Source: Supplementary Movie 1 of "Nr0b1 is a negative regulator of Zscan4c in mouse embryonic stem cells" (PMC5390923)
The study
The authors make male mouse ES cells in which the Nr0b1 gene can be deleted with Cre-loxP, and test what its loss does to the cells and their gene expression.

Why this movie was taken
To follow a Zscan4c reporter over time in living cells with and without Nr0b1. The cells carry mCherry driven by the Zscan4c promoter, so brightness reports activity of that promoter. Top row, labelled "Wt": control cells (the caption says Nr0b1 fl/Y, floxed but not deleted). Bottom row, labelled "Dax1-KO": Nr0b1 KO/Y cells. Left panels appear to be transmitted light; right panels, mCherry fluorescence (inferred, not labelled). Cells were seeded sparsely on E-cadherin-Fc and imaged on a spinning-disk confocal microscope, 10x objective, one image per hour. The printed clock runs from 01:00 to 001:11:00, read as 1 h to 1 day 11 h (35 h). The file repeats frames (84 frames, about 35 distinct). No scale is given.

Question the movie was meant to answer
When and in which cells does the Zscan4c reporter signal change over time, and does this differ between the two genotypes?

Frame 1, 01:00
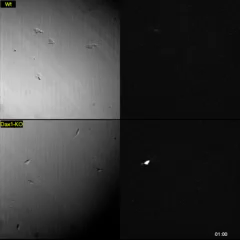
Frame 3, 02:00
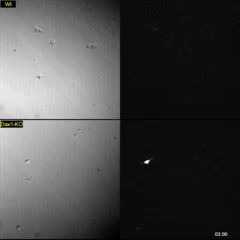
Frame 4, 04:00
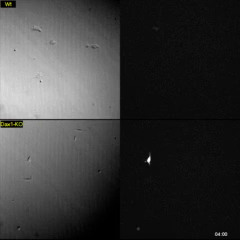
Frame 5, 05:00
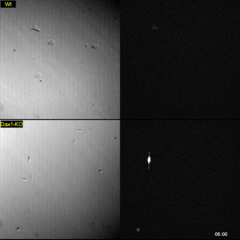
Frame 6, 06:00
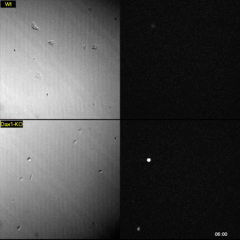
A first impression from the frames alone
A very flat control cell stays apparently undivided for about 27 h, then resolves into about four bodies within a few hours. This control cell spreads very thin with a ruffled edge and shows no clear division up to about 26 h, while other control groups multiply. It draws in at 27-28 h, shows two compact bodies at 29 h and about four by 31-33 h. Two normal cycles cannot fit into that time. Either several thin cells lay so tightly together that they looked like one, or a slow, possibly binucleate or polyploid cell divided into several. The notes' summary names this group as the first control group to show a clear reporter rise (about 59-68 h; those frames are not in these sheets). A slow, flattened history preceding Zscan4 activation would fit the published link between long cycles and Zscan4 (PMC4834046). That connection is inference from one lineage.

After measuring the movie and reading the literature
Flat "undivided" patch may hide several ordinary cells
One thin control patch that looked like a single cell for 26 hours broke up into four or five bodies between 28 and 33 hours, more likely because cells lay unresolved on top of each other than because one cell was exceptionally slow, but the movie cannot settle it.

This concerns one patch among four starting control groups in one movie, with no repeat and no nuclear marker. The number of cells before 27 h therefore cannot be counted, and one test went against the reading I prefer.

The movie has 84 distinct hourly frames. The lowest control group begins as a thin, fringed patch beside a dark body that drifts off by frame 6 and then stays fixed, so it is probably debris. From 6 to 26 h no separate cells are resolved and textured area does not grow. At 28-33 h the area more than doubles, to 118 px. There are three bodies at 29 h and four at 31-33 h. That much of the first reader's description is seen.

Was it one slow cell? The speed of the break-up argues no. By eye, different parts of the patch round up in turn at 28-29, 30-31 and 32-33 h, and two full cycles do not fit there. At 13-15 h the patch also shows two lobes and then contracts, about ten standard deviations beyond the quiet frames. The later rounding peaks, fitted alone, give a 15.5 h period. Run backward it predicts a wave at 16.6 h, two hours after the contraction; the rhythm itself is weak evidence (p = 0.03, chosen after looking). Mouse ES cells on this substrate have a published 16 h cycle (PMC4320234). I infer a division near 14 h with daughters re-spreading over each other.

The size test disagrees. Measured the same way, the patch in frames 7-26 is mostly 36-73 px. One neighbouring cell is 43-64 px and a resolved pair 85-106 px. The patch also fails to grow over 6-27 h while its neighbours do. Since the measure sees contrast, thin cells could be missed, but a single slow or binucleate cell now keeps about 35% between them, against 55% for overlap.

The Zscan4 link is not supported. Strong signal starts at 63-65 h in two edge cells of a much larger group. A control cell beside the fast-multiplying groups follows at about 73 h, and the top group was faintly positive from the start. I did not track descendants. The published association ties Zscan4 to the long cycle itself (PMC4834046), so a long cycle here would be an example of something known.

The source paper uses the movie only for the appearance of positive cells. Figures 2, 4, 5, 6 and 7 show no lineages. The finding is best filed as a probable limit of resolution and sampling, of low interest.

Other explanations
1. One slow cell (at least 27 h) dividing at 28 h: about 20%. For: size of one neighbour, flat area, no resolved split. Against: 3 bodies at 29 h and 4 at 31 h would need a second cycle of 2-4 h.
2. One binucleate or polyploid cell dividing into several: about 15%. For: size of one unit, several bodies within hours. Against: rounding spread over 28-33 h by eye; single-neighbour size gives no sign of an enlarged cell. Not excluded.
3. Two cells present from frame 1, both slow: about 10%. For: two parallel bars in several of frames 6-12. Against: single-cell size; leaves the 14 h compaction unexplained.
4. Lamp, focus or compression making the 28-33 h change: rejected, because static dots do not follow it and none of those frames is a lamp frame. Low resolution does contribute to the one-cell look.
Slow or flat history leading to Zscan4 activation: not supported. 2 cells of a much larger group light up, over 30 h later; 1 cell on the right (x 87, y 61), beside the fast-multiplying groups, turns on at about 73 h, and a cell of the top group at about 79 h. Descendants were not tracked, so this argues against a strong link but does not exclude one.

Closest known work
PMC4834046 (opened at passages), nearest: mouse ES cells imaged hourly with a Zscan4 reporter; cycles run from under 10 h to over 20 h, and Zscan4 is more active in longer cycles. Same: cells, hourly imaging, long cycles, reporter. Different: laminin-511, tracked lineages; word searches for flat or polyploid cells found nothing; activity is tied to the long cycle itself, not to activation generations later.
PMC4320234 (opened at passages): Fucci2 ES cells on E-cadherin-Fc, dendritic-like shape with protrusions, 16 h cycle. Same substrate and similar rhythm; no Zscan4.
PMC7018508 (abstract only): cycle durations correlate within ES lineages. PMC4474668 (abstract only): tetraploid ES cells stay pluripotent.
Left as new: only the untested possibility of a flat, slow, polyploid founder; n = 1.

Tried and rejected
Patch size against one neighbour and a pair: came out against the several-cell reading. Rhythm test: weak and post hoc, p = 0.03. A null for the 14 h compaction from isolated knockout cells was only viewed, not measured, so how often a non-dividing cell contracts this much is unknown. Doubling fits: no growth over 6-27 h, 17.5 h over 27-50 h in this group, while the two neighbouring groups together gave 17.5 and 21.2 h; not used for cell counts because texture misses flat cells. The lack of growth over 6-27 h while neighbours grew counts against a hidden division. Normalising to static dots failed after 70 h and one chosen site held no dot. Low-group fluorescence before 48 h: no clear excess. Five searches of ten used; none returned this event.

